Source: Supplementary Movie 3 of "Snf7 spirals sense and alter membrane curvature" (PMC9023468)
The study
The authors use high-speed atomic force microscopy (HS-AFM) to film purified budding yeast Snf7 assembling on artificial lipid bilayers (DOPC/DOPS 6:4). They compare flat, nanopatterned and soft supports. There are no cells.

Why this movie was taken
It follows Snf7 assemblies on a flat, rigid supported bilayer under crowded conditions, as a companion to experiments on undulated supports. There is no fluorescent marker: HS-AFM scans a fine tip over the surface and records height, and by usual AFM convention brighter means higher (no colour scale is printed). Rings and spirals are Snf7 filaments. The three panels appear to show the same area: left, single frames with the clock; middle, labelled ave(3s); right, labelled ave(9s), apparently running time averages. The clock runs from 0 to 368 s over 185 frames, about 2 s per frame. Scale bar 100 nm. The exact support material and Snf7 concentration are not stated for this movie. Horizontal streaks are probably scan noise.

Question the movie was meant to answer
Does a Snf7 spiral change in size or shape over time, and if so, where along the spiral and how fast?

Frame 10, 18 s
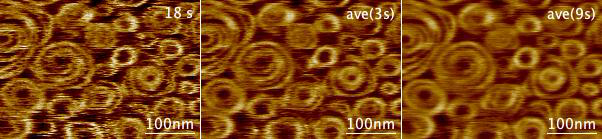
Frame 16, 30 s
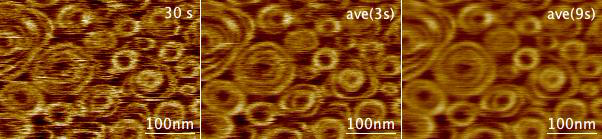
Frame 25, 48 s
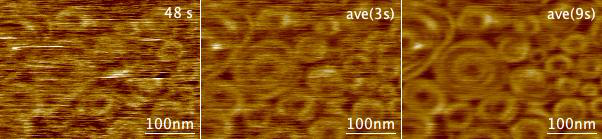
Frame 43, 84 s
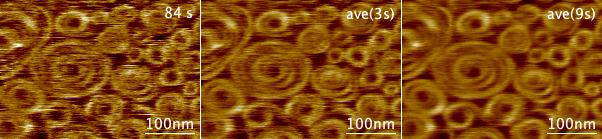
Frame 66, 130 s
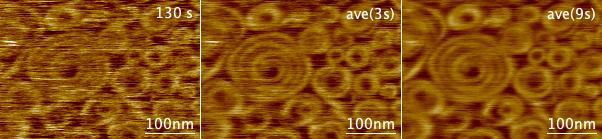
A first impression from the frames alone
A tall spot persists in the left-hand spiral for about a minute, then becomes a slanted streak as that spiral recedes. The notes do not mention this feature. Seen: a compact spot higher than any nearby filament appears at the left-hand spiral by about 42 s. It recurs at the same place in single scans and both averages at 48, 52, 62, 72, 84 and 94 s, so it is not a one-line streak. From about 104 s it is drawn out into a slanted high segment that remains to about 210 s, and fewer concentric strands of the left-hand spiral are visible by then. Inference: a filament may have stacked on or crossed another, or the inner turns may have lifted out of the plane, as a stressed spiral could do when it buckles. It precedes the extra strand on the large spiral's touching flank at 94-100 s, so it could also mark a point where filament is handed from one spiral to the other. An adsorbed protein clump is the dull alternative.

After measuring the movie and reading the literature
Bright spot on one cropped protein spiral
In one movie, one Snf7 spiral carries a small raised spot, about 15 by 10 nanometres, that stays for roughly three minutes while dimming and drifting to the image edge; it is not the origin of the slanted streak seen later, and it may simply be stuck material.

The claim that survives is narrow: 1 spiral in 1 movie. Four tests that would settle the cause could not be run here: calibrated height, trace against retrace, the uncropped spiral, and repeats in other movies.

Seen. Snf7 filaments wind into flat spirals on a supported bilayer. On the cropped left-hand spiral, beside its dark centre, a compact spot about 15 by 10 nm rises on what had been an ordinary filament crest. It exceeds 5 robust SD in about 25 of 27 single scans in frames 24-50, 14 of 16 in frames 51-66, 16 of 24 in frames 67-90 and 7 of 15 in frames 91-105, against about 1 of 16 before. Random positions stay at or below 0.33 at the 99th percentile. Its display height is 2.1-2.7 times the ordinary crest-to-gap range at 48-120 s, but the colours saturate and are uncalibrated, so filament thicknesses cannot be counted. Single-frame height is not unique, since other places reach 5-6 SD and once 8.9; persistence is what stands out.

Refuted. The spot does not become the slanted streak. The streak is an outer strand about 25 rows lower that brightens from about 100 s, and both are visible until about 200 s. The spot dims and drifts to the crop edge, so its true end is unseen.

Untested cause. At about 100 s the spot moved 3 px with the left spiral's arc while the lower ring moved 0. Yet the arc moved 7-8 px, and the spot had drifted before that while the arc was still, so attachment to that turn is only weakly supported. Another bright spot sat at the edge of the same spiral until about 26 s. My order is adsorbed clump (45%), stacked Snf7 (25%), lifted turn (15%), fixed bump (10%), artefact (5%). Filament handover is unsupported: the spot is 29-40 nm from the contact, and the paper explains the large spiral's new strand as peripheral growth.

Print. Fig. 2j contains the spot without comment. The nearest result is in the same paper: vertical stacking and protruding inner rings on soft PDMS. In a relative, Vipp1, central rings rise about 1 nm. What is left as new is one raised point, rather than a ring, lasting about three minutes on a rigid support. Movies 10 and 11 gave no hits, but my detector missed 99-100% of inserted spots there, so they say nothing. Interest is low.

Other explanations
1. Local upward lift of an inner turn, about 15%. For: location; 'protruding inner rings that collapsed' on PDMS. Against: a spot, not a ring; rigid support; Fig. 8 transitions lower the centre.
2. Bump fixed in or under the bilayer, about 10%. For: moved less than the spiral. Against: moved 3 px at about 100 s while the lower ring moved 0, and was an ordinary crest at 0-36 s. After about 150 s the lower ring also drifts 2-5 px, so later movement cannot separate spot from field drift.
3. Scan, feedback or tip artefact, about 5%. Against: persistence, several lines, symmetric profile. No retrace.
4. Filament handed from the left to the large spiral at the spot: not supported by any test here, and not directly excluded. The spot is about 25 px (40 nm) from the flank before 100 s and about 18 px (29 nm) after. Fig. 2j arrowheads mark the large spiral at its left flank at 82 s, top at 100 s, upper right at 114 s, and the caption says the filament grows at the periphery, which accounts for a new outer strand. The arc and upper ring shift 7-8 px at about 100 s (upper ring correlation only 0.71); that the growing spiral pushes them is inference.
5. Spot drawn out into the streak: excluded in 1 of 1; both coexist about 25 rows apart.

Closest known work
PMC9023468 (opened; source paper), nearest: on soft PDMS some Snf7 spirals 'seemed to stack vertically before collapsing' and inner rings protruded then collapsed. Same: Snf7, passing extra height. Differs: soft support, whole spiral or ring, early growth, about 10 s in Fig. 6e.
PMC11919738 (opened; Vipp1): inner turns rise with maturation and central rings protrude 1.0 nm over neighbouring filaments. Differs: other protein, whole ring.
PMC10538557 (opened; Vps60): nothing on a raised spot in the passages read.
Left as new: only that one point, rather than a ring, was raised for about three minutes in one crowded spiral on a rigid flat support, cause unknown. Earlier HS-AFM papers (Chiaruttini 2015, Mierzwa 2017) were not found by search and were not read, so this gap is not proof of novelty.

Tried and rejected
Line artefact: profile symmetric, several lines. Fixed bump: displacement against lower ring and arc, result mixed. Spot-to-streak: kymographs and block means show two objects. Repeats in Movies 10/11: zero hits, but 0-1% of inserted spots found, so discarded; only 53% found in the main movie. Persistent hits at the upper right of the main movie lie on the printed clock. Arc tracking after about 120 s often correlates at only 0.5-0.8 and was not used. Absolute height: not recoverable.

